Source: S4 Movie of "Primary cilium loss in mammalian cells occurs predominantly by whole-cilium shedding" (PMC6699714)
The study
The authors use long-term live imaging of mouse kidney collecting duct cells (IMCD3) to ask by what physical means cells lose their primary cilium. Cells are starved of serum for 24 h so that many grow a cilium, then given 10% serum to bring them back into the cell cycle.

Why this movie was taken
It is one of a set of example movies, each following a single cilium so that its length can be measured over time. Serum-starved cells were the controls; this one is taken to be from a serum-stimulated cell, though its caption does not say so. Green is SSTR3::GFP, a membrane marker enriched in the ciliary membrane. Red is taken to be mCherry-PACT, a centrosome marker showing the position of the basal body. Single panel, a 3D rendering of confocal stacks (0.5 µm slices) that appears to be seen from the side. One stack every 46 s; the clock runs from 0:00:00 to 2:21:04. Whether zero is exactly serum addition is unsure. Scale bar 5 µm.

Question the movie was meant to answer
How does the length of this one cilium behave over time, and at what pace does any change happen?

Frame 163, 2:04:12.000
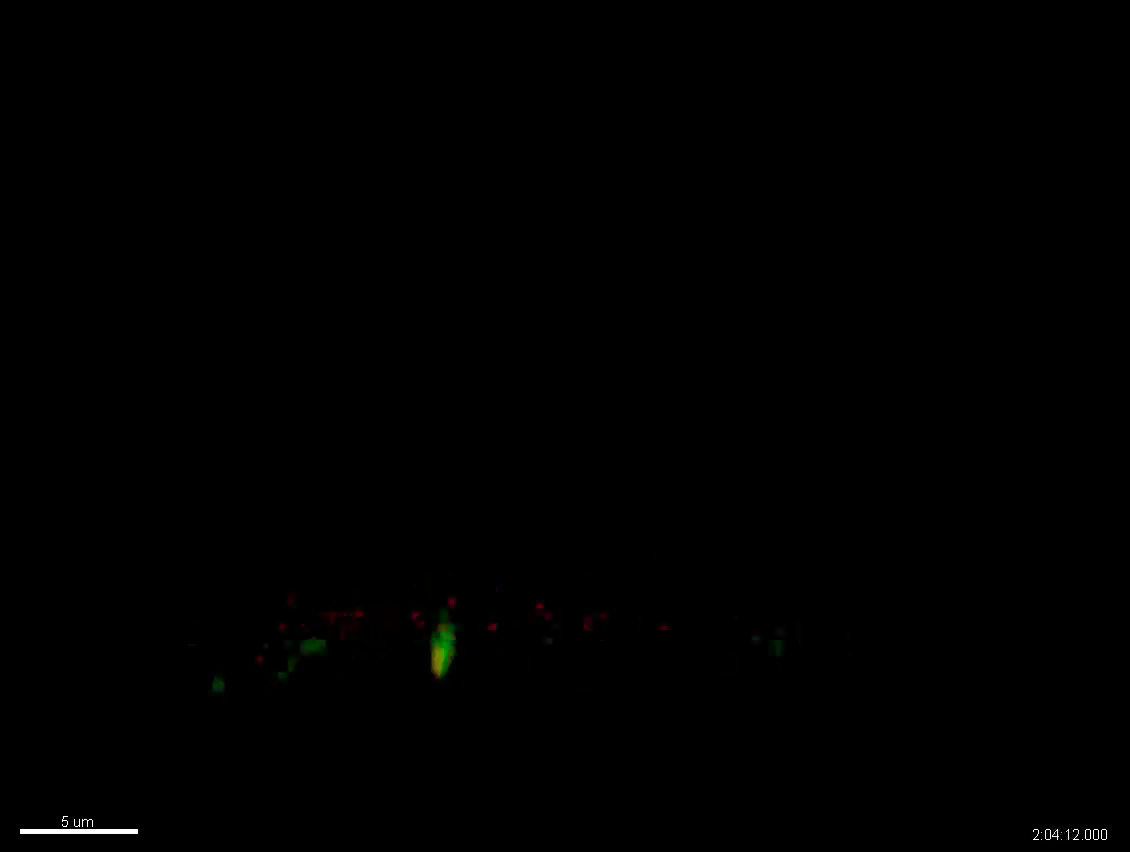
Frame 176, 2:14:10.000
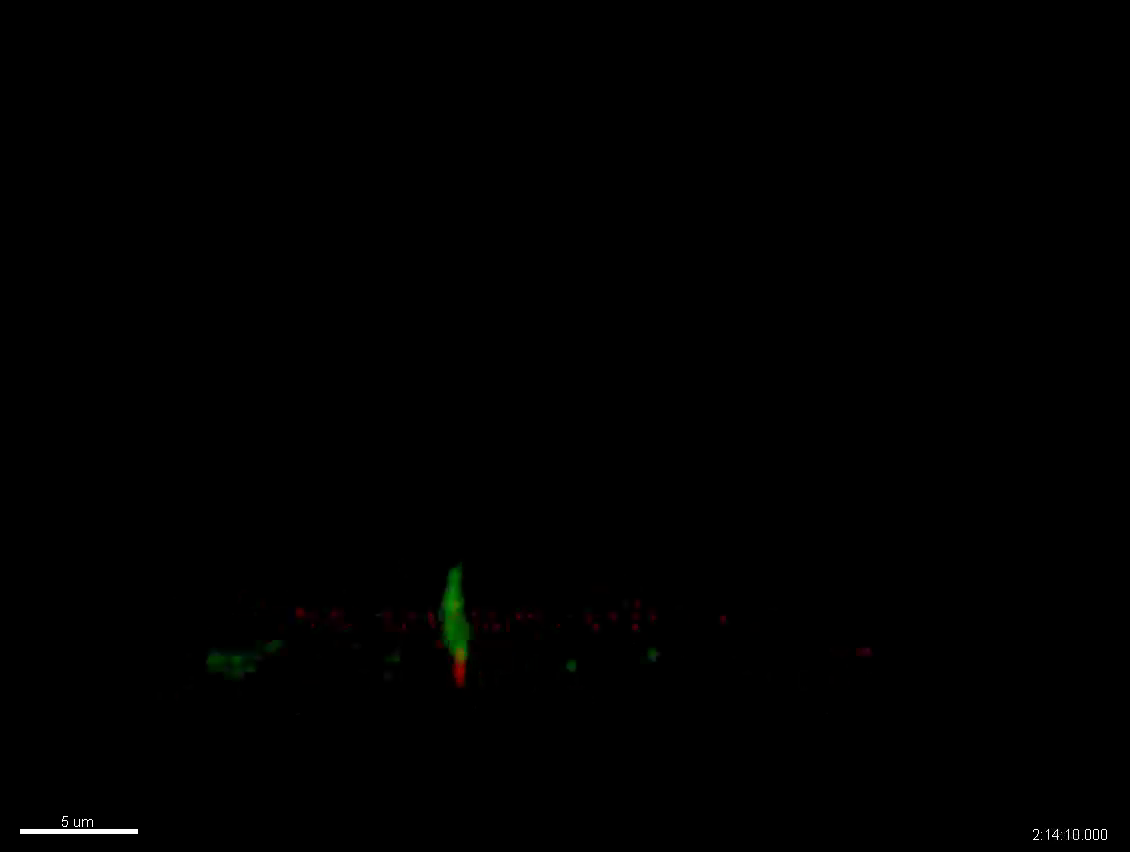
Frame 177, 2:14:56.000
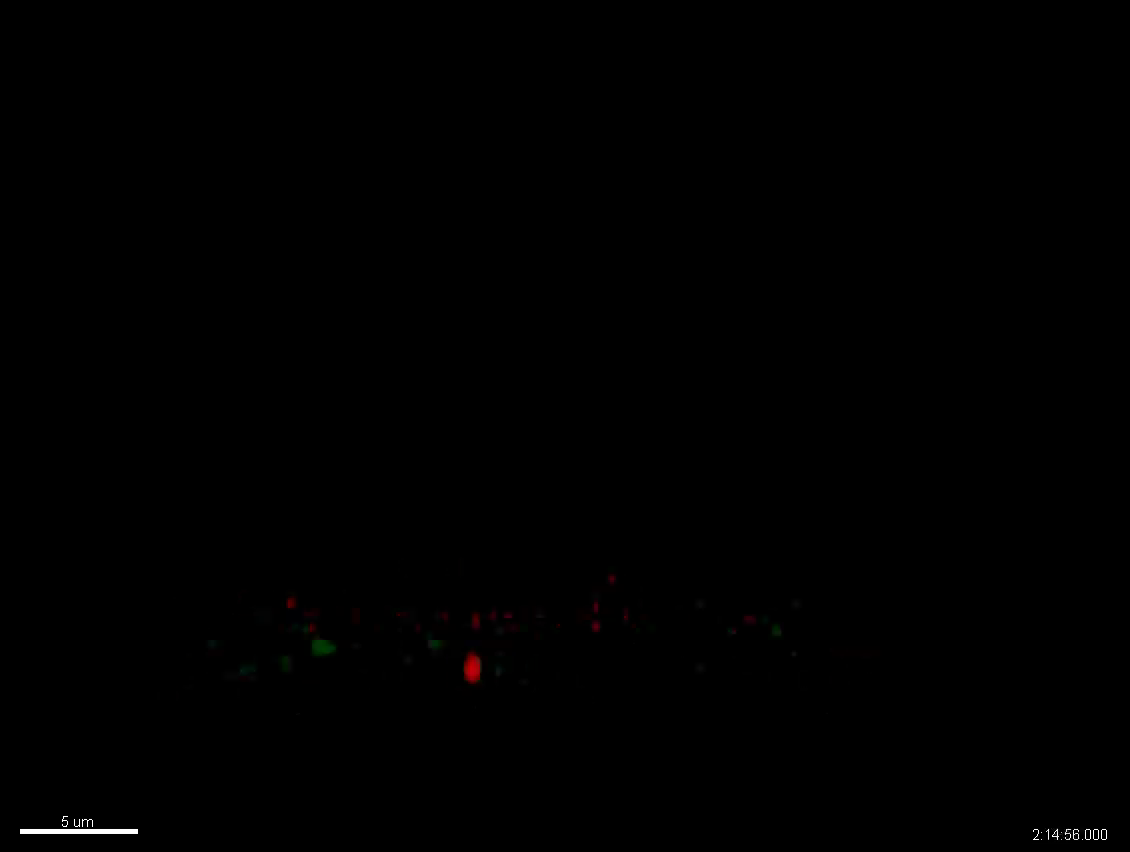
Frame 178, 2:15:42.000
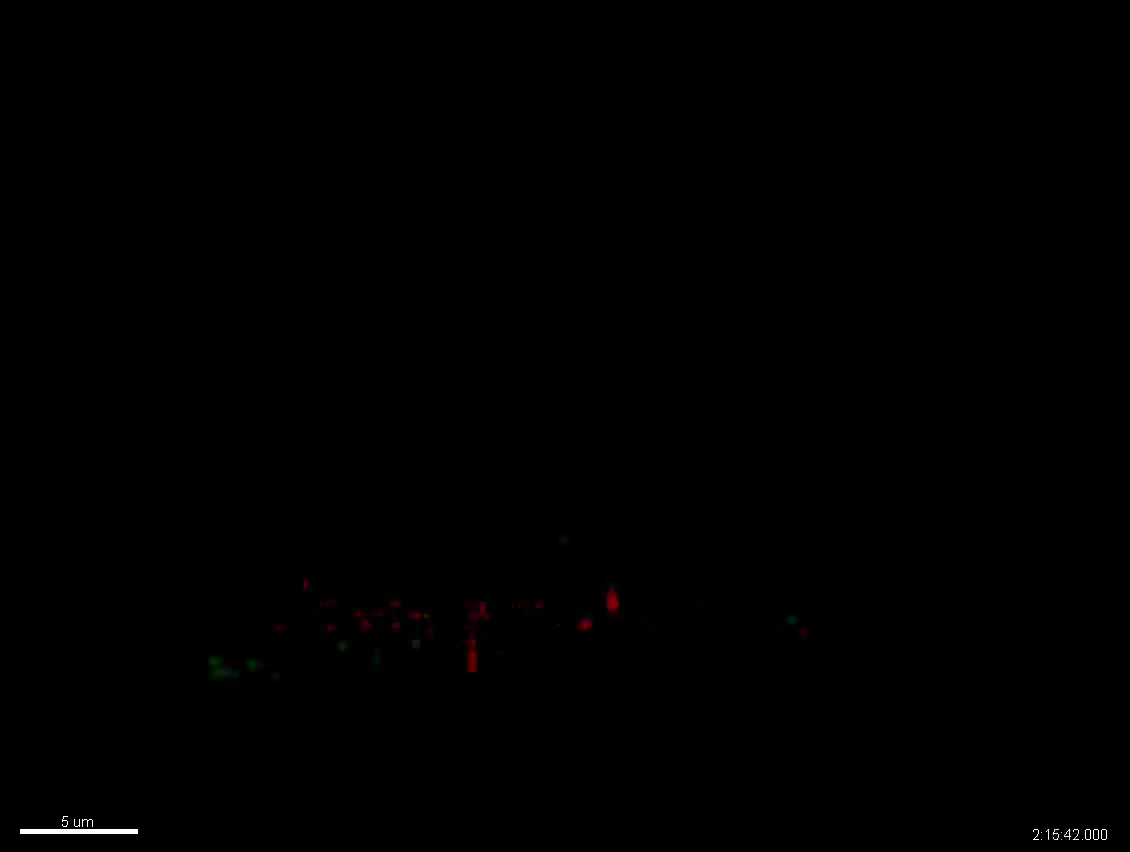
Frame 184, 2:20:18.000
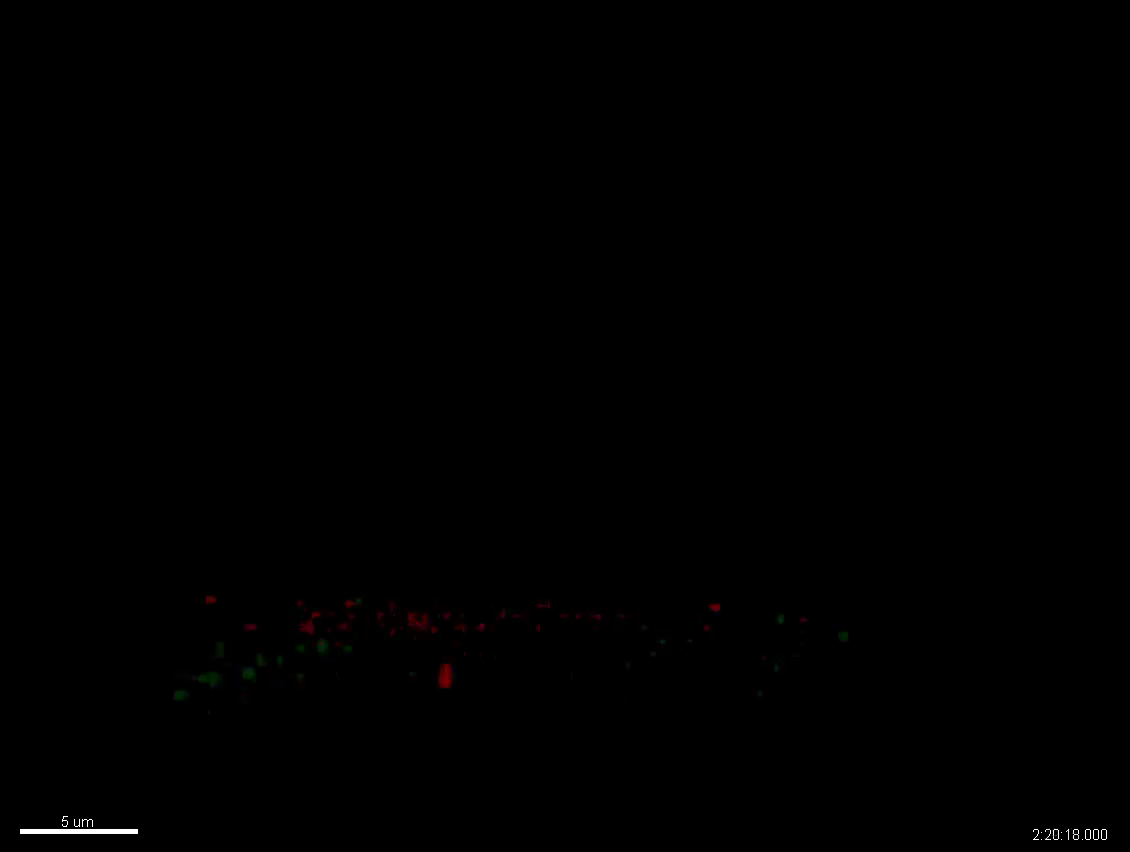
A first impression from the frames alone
The long low posture before loss may be a cilium lying flat on a basal hinge rather than one folded on itself. Seen: from about 1:56 the shaft leans and shortens in projection. From about 2:05 to 2:10:20 it is a cluster of side-by-side vertical lobes about 2 µm tall (frame 169). It stands at about 4 µm by 174 and is gone by 177. Inference: 2 µm may be mostly axial blur, so the lobes could be points along a shaft lying nearly horizontal, partly along the line of sight. A 4 µm axoneme is unlikely to fold tightly several times without damage, so a bend of nearly 90 degrees at the base is the simpler reading. That would load the region where a later cut is inferred. Earlier, shorter dips reversed without loss, so a causal link is speculative.

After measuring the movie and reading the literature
Cilium lies flat before loss; control does too
Minutes before this kidney-cell cilium vanished it probably tipped over and lay nearly flat rather than folding up, but one starved control cilium took a similar pose and kept its cilium, so the pose is not by itself a sign of coming loss.

What cannot be tested comes first. No top view or raw stack exists for this cell, so depth, true length and the angle at the base are unmeasured; and with two trackable loss events no link between posture and loss can be tested statistically.

The observation holds. In this one cilium, nine consecutive stacks (161-169, 6.9 min) are low, about 2 µm at the least, after a lean from about frame 151. The cilium is 4.0 µm tall in 172-176 and absent from 177. The side-by-side lobes are genuine peaks.

Lying nearly flat is the likeliest reading (about 70%). The centre line is level in 5 of 9 low frames, the green centre drops from 2.2 to 0.6 µm above the foot, and green covers more than half of the foot in 6 of 9 frames, as a shaft pointing partly along the view would do. Upright height returns within about two minutes, too fast for regrowth. Against it: 4 of 9 low frames are not level, overlap was also high in 140-152, the lobes are no taller than the columns of the plain lean, and the visible width is only about 1.5 µm, so most of the shaft would have to be hidden in depth. An arch or loose fold (about 15%) and movement between slices (about 10%), which the authors describe for a shed cilium, remain open. A hinge exactly at the base is inferred.

The proposed link to loss does not gain support. A low phase comes before loss in 1 of 2 trackable losses. S3 had none by the height rule, only one leaning frame three frames before loss, and was 7.2 µm tall in its last frame. The one trackable starved control, S1, shows a near-horizontal shaft with the foot at or near its end in 4 of 16 viewed frames, and width/height above 0.65 in 80 of 478 frames, with runs up to 24 min; it still has a cilium at 12 h. S4 itself flattened and recovered earlier (frames 34, 36, 57-58, 102) and was upright for its last four frames.

Fig 2A.4 plots this cell with points too sparse to show the low phase; Fig 2A.1 prints a leaning control; S2 Fig uses control length fluctuation as error. The nearest paper opened, PMC7105448, already models a compliant base with a moving basal body; hinged or kinked bending under flow is in PMC3555858, abstract only. What is left is one description of a low spell before one loss, made ordinary by the control. Projected height in such movies should not be taken as length.

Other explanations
1. Arch, fold or curl, about 15%. For: 4 of 9 low frames are not level, right lobes sit lower in 167-169 and 172, and narrow visible width fits a compact shape. Against: level line in 5 of 9, and a clean horizontal shaft in the control. Not excluded.
2. Movement between slices as the main cause, about 10%; likely contributes. For: the paper gives about 2.6 s per slice and describes such distortion for a shed cilium; fits frame 172. Against: 9 consecutive stacks are low (161-169), and lobes share one height, whereas a moving point gives one position per slice. Not tested on raw slices.
3. True shortening to 2 µm and regrowth, about 3%: needs doubling in about 2 min.
4. Rendering or camera effect, about 2%: the speckle band stays near rows 614-639 while the foot moves past it, so absolute height may be affected, but a fixed camera does not make lobes.
Separate question, flat posture as cause of loss: about 4%; 1 of 2 losses, plus a control with none.

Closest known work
Nearest opened besides the source: PMC7105448 (passages read). Same: primary cilium on a compliant base (rotational stiffness) with actomyosin-driven basal body motion; says the fixed end is neither free, clamped nor hinged. Differs: optical-trap tip motion, no large tilt and no loss.
PMC6699714 (source, passages read): same cell; length fluctuation used as error; posture not discussed in passages read.
Not opened, abstracts only: PMC3555858, cilia under flow show smooth bending, rigid-body rotation and a hinged or kinked pattern; PMC4750300, orientation to the imaging plane biases length measurement.
Left as new: only the description of one multi-minute low posture without deliberate flow, shortly before loss, in one cilium; the control makes it unremarkable. No paper linking flat posture to loss was found in six searches of titles and abstracts (28-31, 37, 38), which is weak evidence of absence.

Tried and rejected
First views used a wrong crop and were blank. A lobe script failed at an image edge, redone in a check. The first run on other movies returned nothing, rerun at half resolution in a check. S2 tracker picks up background bands and was not used. Summed green and area did not decide fold versus lie: area falls to 2.07 from 2.98 µm² between 163-171 and 173-176, which either end-on viewing or a fold could give. In S1, one low run (226-236) includes frame 226, a dim short upright object rather than a flat shaft, so height alone overcounts flatness; width/height is the better count, but only sampled frames were checked by eye. S3 has one frame (20) with width/height above 0.65, a lean at 5.3 µm height three frames before the loss. S6, the only top view, is another cell with a short upright cilium.

